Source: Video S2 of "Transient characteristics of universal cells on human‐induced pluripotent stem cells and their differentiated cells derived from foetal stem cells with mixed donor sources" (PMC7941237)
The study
The authors mix amniotic fluid from 2 or 5 donors, grow human amniotic fluid stem cells from it, reprogramme these with Sendai virus into induced pluripotent stem cells (hiPSCs), and examine HLA expression and the response to mononuclear cells from other people, before and after differentiation.

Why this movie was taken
It belongs to the characterisation of cells taken through a cardiomyocyte differentiation protocol (CHIR99021, then IWR-1, in RPMI/B27). As labelled, the cells come from the 5-donor line, hiPSCs (mix-5), with no mononuclear cells added. Single panel, apparently transmitted light, with no fluorescent marker stated. Scale bar at lower right appears to read 100 µm. Day of differentiation, frame interval and duration are not stated, and no clock is printed.

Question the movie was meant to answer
What, if anything, do the differentiated cells do over the recording, and where in the field?

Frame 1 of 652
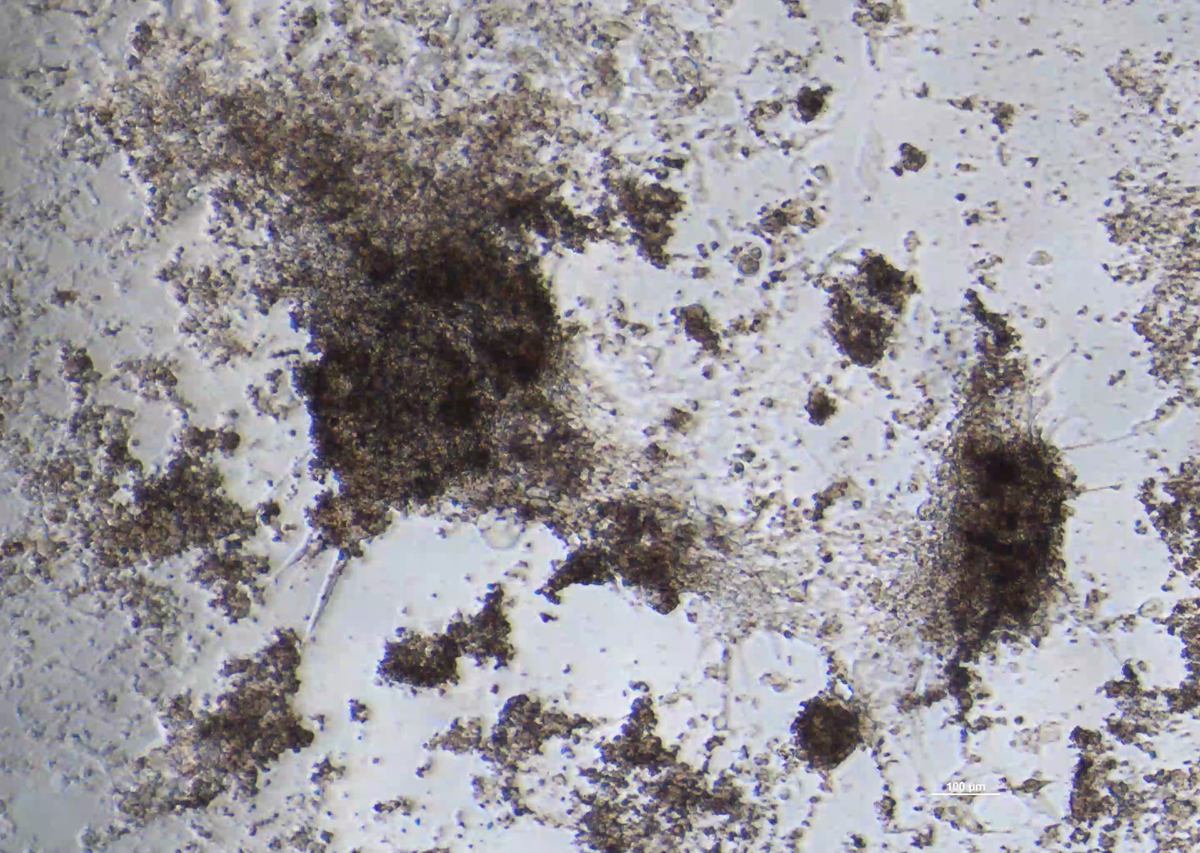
The culture holds what remains of a human iPSC population, reprogrammed from pooled amniotic fluid stem cells and, if the file is correctly labelled, pushed toward heart muscle. In this type of protocol, CHIR99021 inhibits GSK3 and so activates Wnt signalling to induce mesoderm, then IWR-1 blocks Wnt so that cardiac progenitors can form. Cardiomyocytes that mature this far typically fire spontaneously: membrane depolarisation admits calcium, the sarcoplasmic reticulum releases more, and sarcomeres shorten. Gap junctions spread the excitation, so a connected cluster contracts as a unit. The recording tests whether any cells here do this, and whether separate clusters share a rhythm.

The surviving cells have gathered into two large multilayered masses, dark because thick tissue scatters and absorbs light, joined by a thinner, granular bridge that could carry force or excitation between them. Slender processes run from both masses onto the substrate, probably stromal-like cells or stretched strands anchoring them. Around them lie many small rounded cells and loose clumps, probably dead or detached cells, which are common in this protocol. A single frame cannot show contraction, and without a cardiac marker the masses' identity remains open; rhythmic shortening would be the functional evidence to look for.

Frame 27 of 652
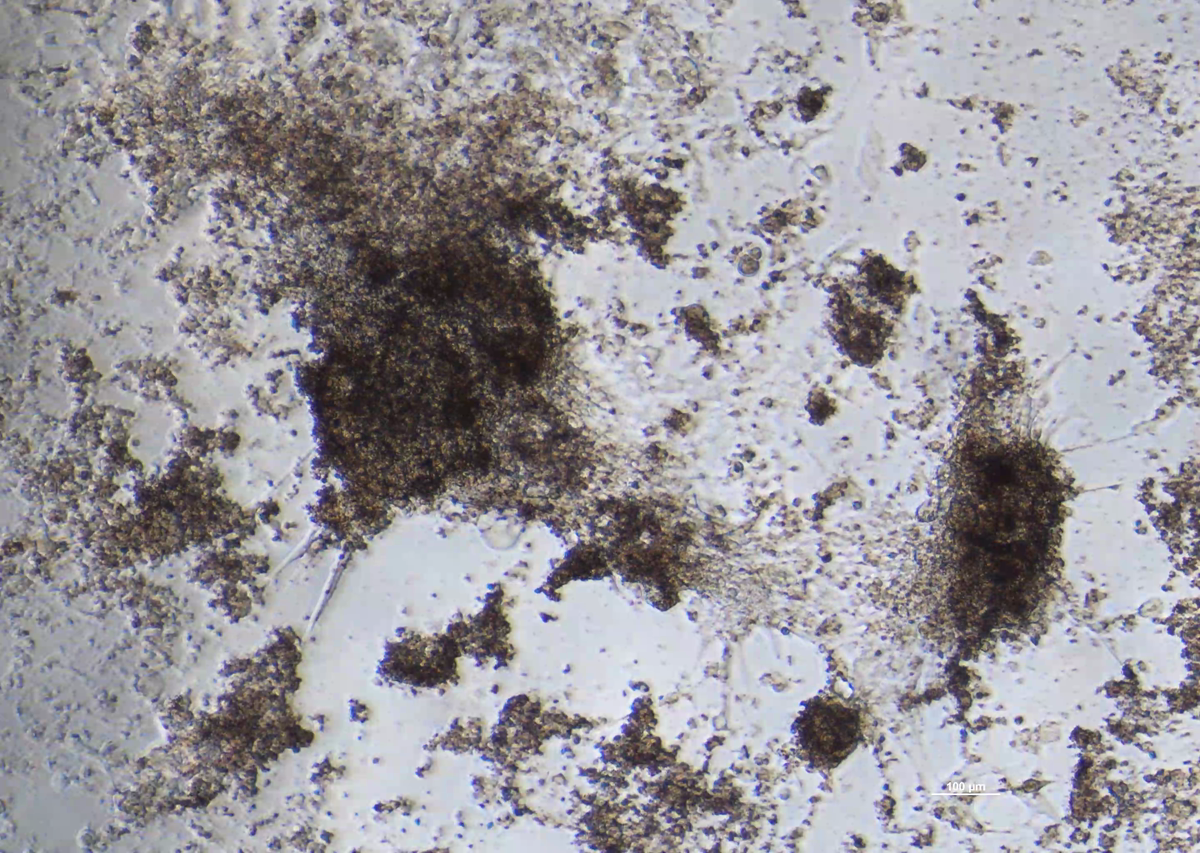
The tissue contracts in this interval. Starting near frame 11, both masses and the bridge pull inward together within about six frames, and they are still shortened at frame 27. The large mass drags its anchored corner about 10 µm inward and draws the process there out with it. The bridge's free edge moves about 5 µm toward the large mass, and the smaller mass draws in from both ends by 2 to 4 µm. The loose cells and unattached clumps stay put, so the cells are shortening rather than being shaken or washed.

A fast pull shared by connected tissue is what coupled cardiomyocytes would produce: calcium enters, the sarcoplasmic reticulum releases more, and sarcomeres shorten together. Slow non-muscle tension would not normally rise this quickly if playback is near real time. One pull cannot show a rhythm, and the long hold that follows may be compression repeating the same picture rather than a sustained contraction.

Fine strands fan from the large mass's flank and from the bridge across the gap, probably stretched cells or matrix that carry some of this load.

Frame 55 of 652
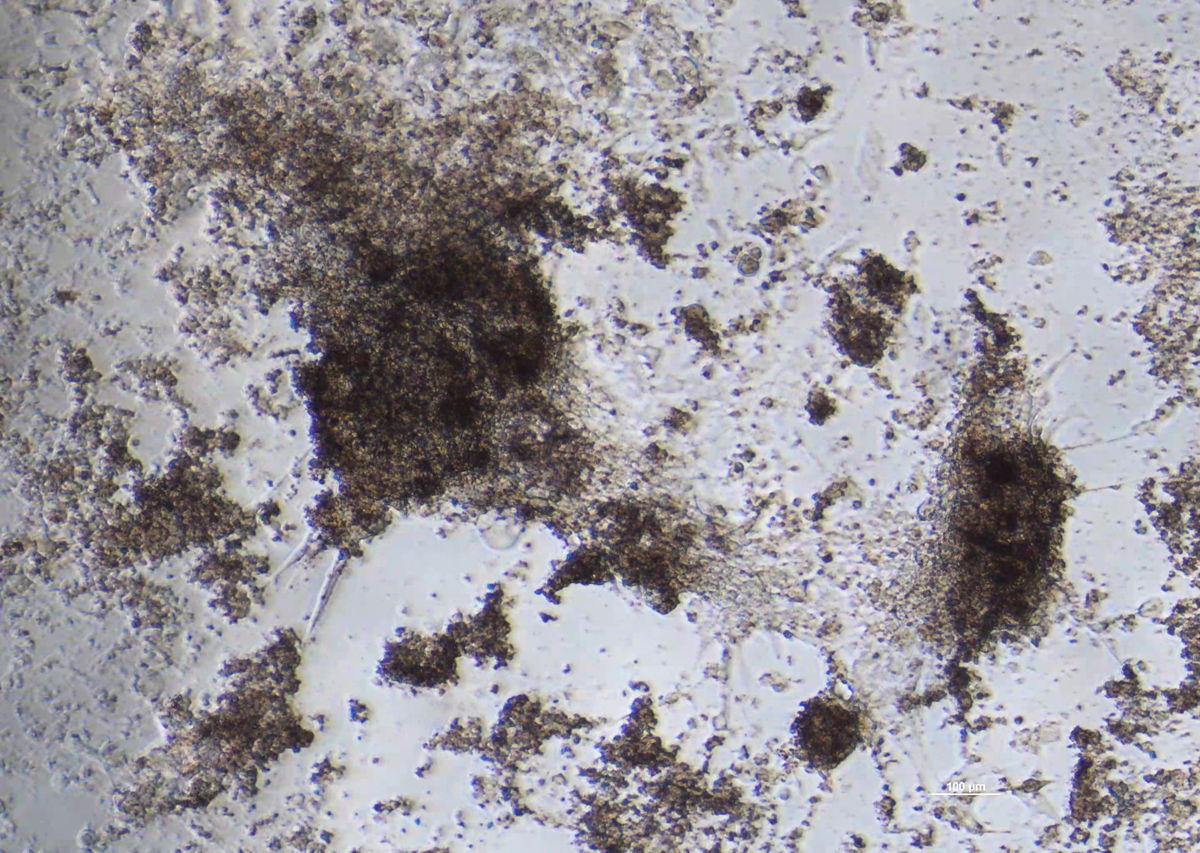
The tissue relaxes. By frame 37 the large mass's corner, the bridge and the smaller mass have all gone back to where they lay before the pull, and they stay there to frame 55. A full return means the pull was reversible: the sarcomeres probably let go as calcium was pumped back into the sarcoplasmic reticulum, while the stretched processes and surrounding matrix recoiled and helped restore the resting shape.

Every region lets go in one abrupt step after a stretch of almost unchanging pictures. That looks like compression withholding the movement, so the length of this first contraction and the speed of its relaxation should not be read as physiology.

The loose cells again stay in place, arguing against medium flow. The movement belongs to the connected tissue, which includes both masses and the bridge. One contraction and one release fit a beat, but a second at a sensible interval is needed to call it rhythmic.

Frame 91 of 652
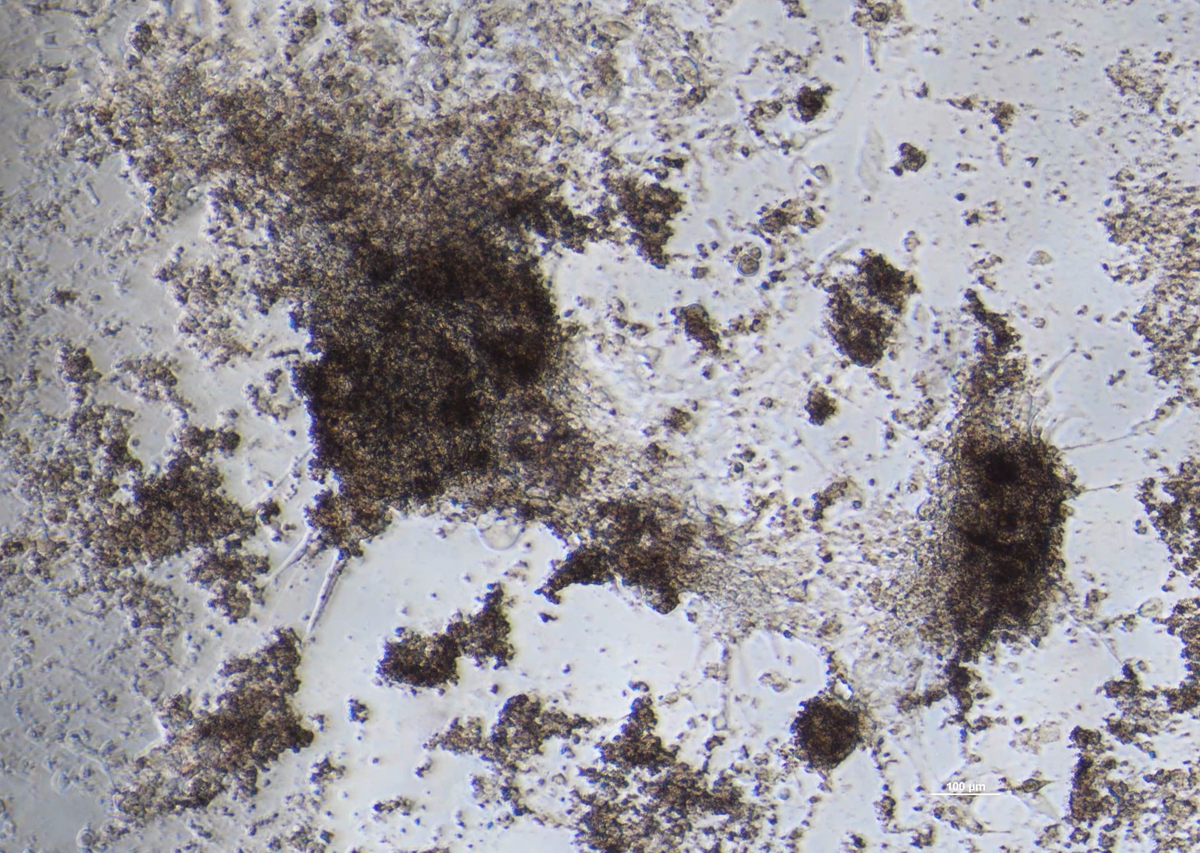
The tissue contracts a second time, so it is beating. The pull starts near frame 67, is greatest around frame 73 and is mostly over by frames 81 to 83, after which the tissue lies at rest to frame 91. The same places move in the same directions as before: the large mass's corner is drawn inward, the bridge's free edge moves toward the large mass, and the smaller mass shortens from both ends. The corner processes and flank strands follow the tissue, so they carry a load that rises and falls with each beat.

This contraction begins about 56 frames after the first. If playback is near 30 frames per second, that is roughly 1.9 s, or just over 30 beats per minute. Other clusters of human stem-cell cardiomyocytes beat at 28 and 61 per minute near 37 °C and slowed when cooled (PMC10643565), so this pace is plausible for spontaneous cardiac firing. Skeletal or smooth muscle is not excluded by movement alone, but a shared, spontaneous twitch after cardiac induction makes cardiomyocytes the likely source.

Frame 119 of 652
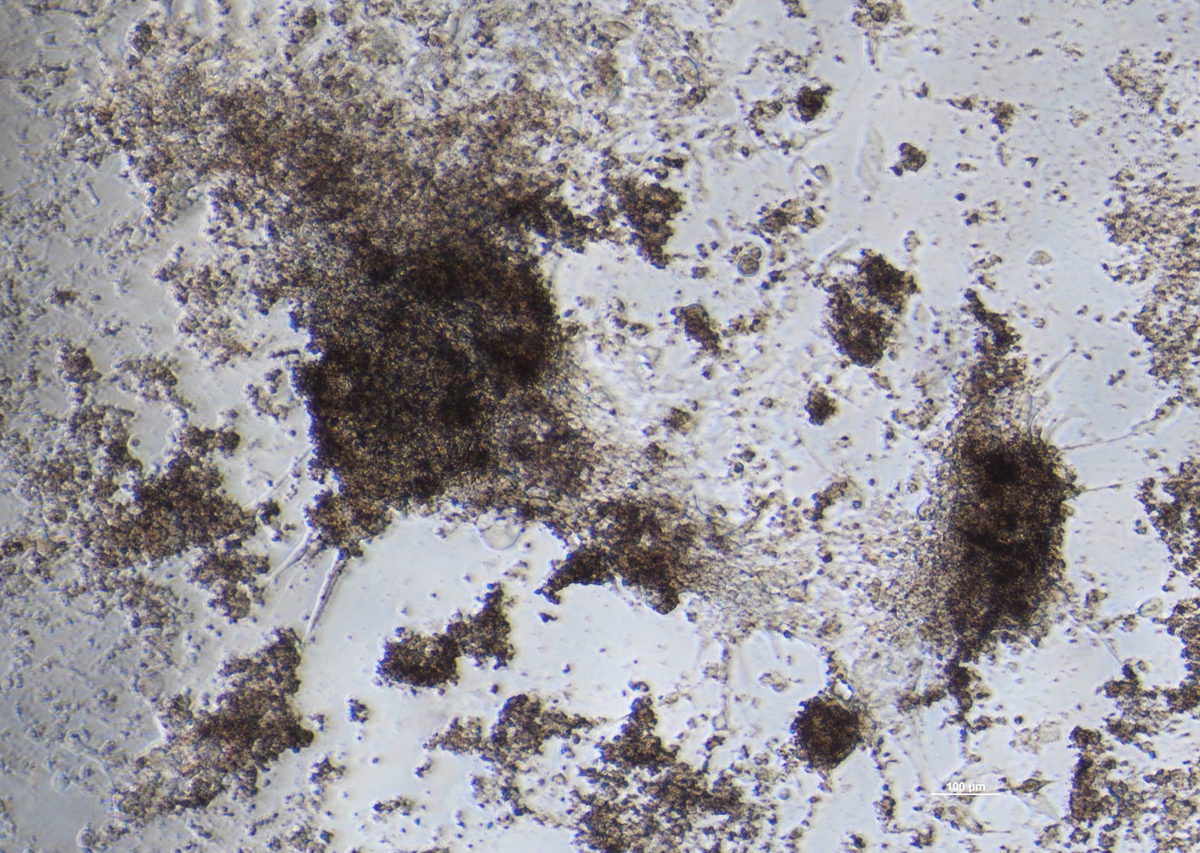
The tissue rests through this interval. The large mass's corner, the bridge and the smaller mass all hold their resting positions to within a fraction of a micrometre, so no contraction falls between frames 91 and 119. The slight changes of grain along the large mass and bridge come without displacement and are not evidence of local shortening.

This is the pause between beats, and a quiet surface does not mean quiet membranes. In spontaneously beating cardiomyocytes, pacemaker currents and sodium-calcium exchange typically bring the membrane slowly back toward threshold during such a pause, while the sarcoplasmic reticulum refills. None of that can be seen without a voltage or calcium signal. The last contraction began near frame 67, so by frame 119 the pause is already close to the length of the first interval.

The resting shape also shows a steady load: the corner processes stay straight, probably held by matrix and non-muscle actomyosin between beats.

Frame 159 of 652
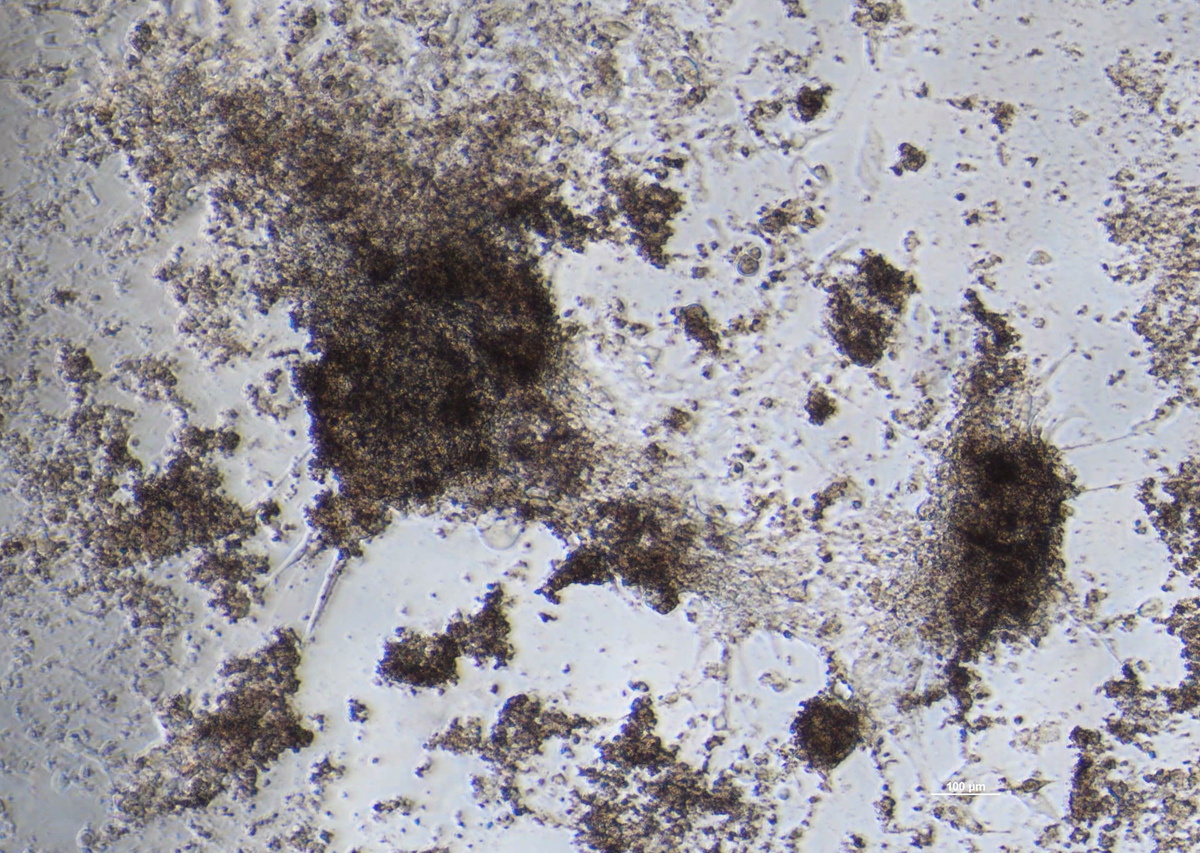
The tissue beats a third time. It begins to pull near frame 121, reaches its greatest shortening around frames 123 to 127 and has mostly relaxed by frame 135, then rests to frame 159. The rapid shortening and slower return are typical of a cardiac twitch. This beat starts about 54 frames after the second, so the rhythm so far is regular.

The large mass's corner shows how the twitch loads its surroundings. The tissue there is drawn inward by about 10 µm, while the far end of the anchoring process moves only about 2 µm. The process therefore lengthens, by roughly 6% of its 100 µm, and springs back when the muscle lets go. It behaves as a passive elastic tether, probably a stretched stromal-like cell or strand of matrix, rather than as part of the muscle.

The bridge and the smaller mass move in the same beat, so contraction is not confined to the large mass. The loose clumps between them stay still.

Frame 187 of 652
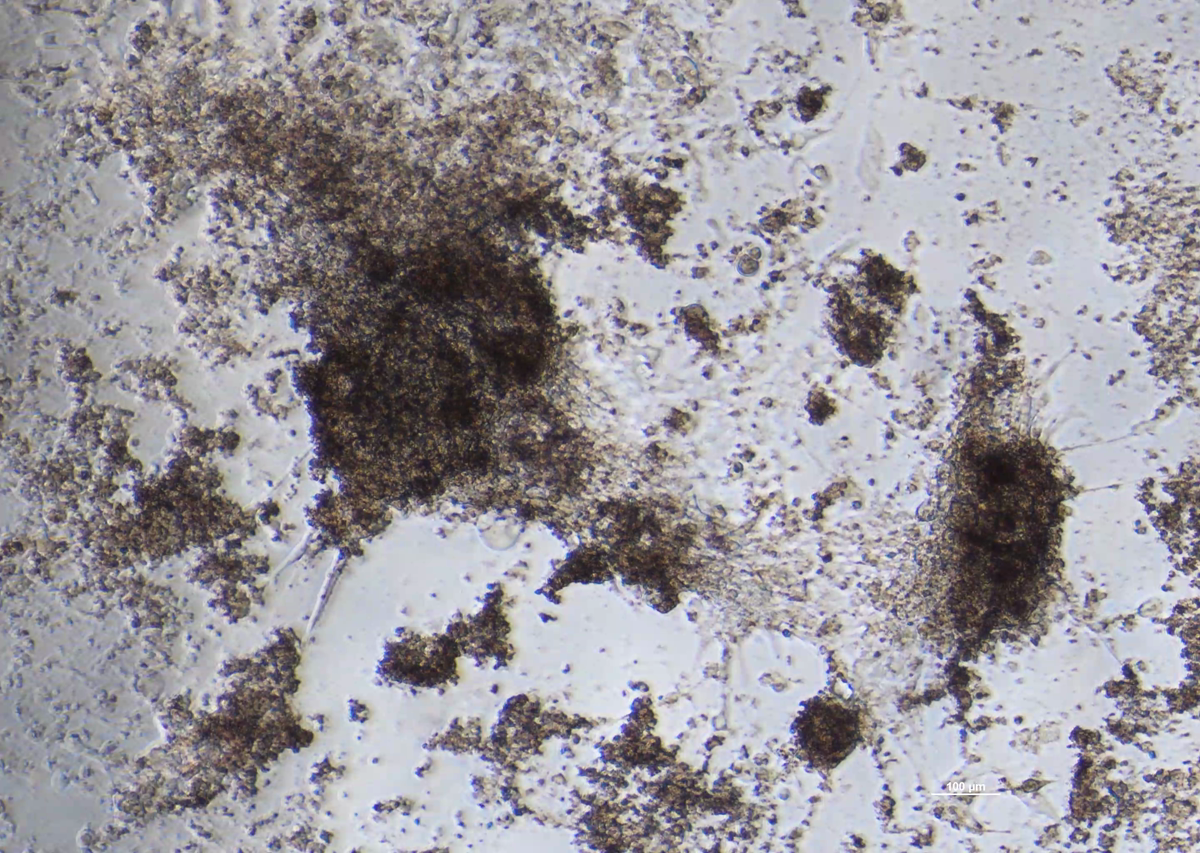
The tissue beats a fourth time, starting near frame 175, again about 54 frames after the beat before. The large mass, the bridge and the smaller mass begin to shorten within about a frame of one another, then let go at different times. At frame 187 the large mass and the bridge have less than a fifth of their shortening left, while the smaller mass is still about half to two-thirds contracted. The darker, smoother grain inside the large mass late in the interval comes partly from this movement.

Near-simultaneous activation with unequal relaxation suggests that excitation reaches both masses quickly, but that their cells hold tension for different times. Longer action potentials, slower calcium removal by the sarcoplasmic reticulum or a different elastic load in the smaller mass could each explain it; the movie cannot choose between them.

The dense part of the large mass is several hundred micrometres across. Oxygen may reach its core poorly, as in other thick aggregates, but enough live muscle remains to move its flanks by several micrometres.

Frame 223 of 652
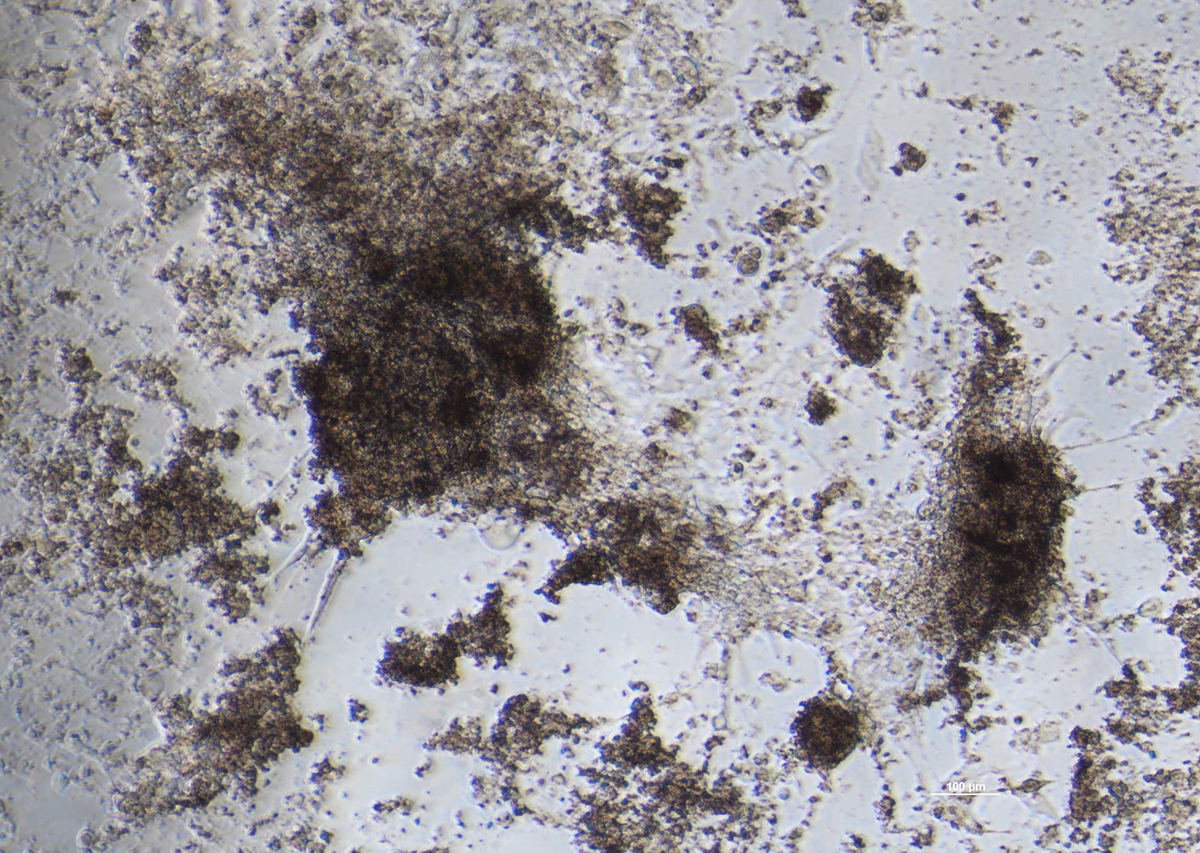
The smaller mass finishes relaxing and the whole tissue then rests. At the start of the interval the smaller mass and its apron are still partly shortened; they ease outward to within about a tenth of the full displacement by frame 193, and the last small part fades over the next ten or so frames. The large mass and bridge, which had nearly let go already, change little. From there to frame 223 no region contracts.

A quick return followed by a slow tail is common in muscle: calcium is first pumped rapidly back into the sarcoplasmic reticulum, then the viscous matrix and cell layers creep to their resting length. Here the tail could also be shaped by compression, so its exact time course is uncertain.

The apron is thin and moves in each beat, so it is mechanically tied to the dense smaller mass. Whether its own cells shorten or it is simply towed cannot be told from stillness.

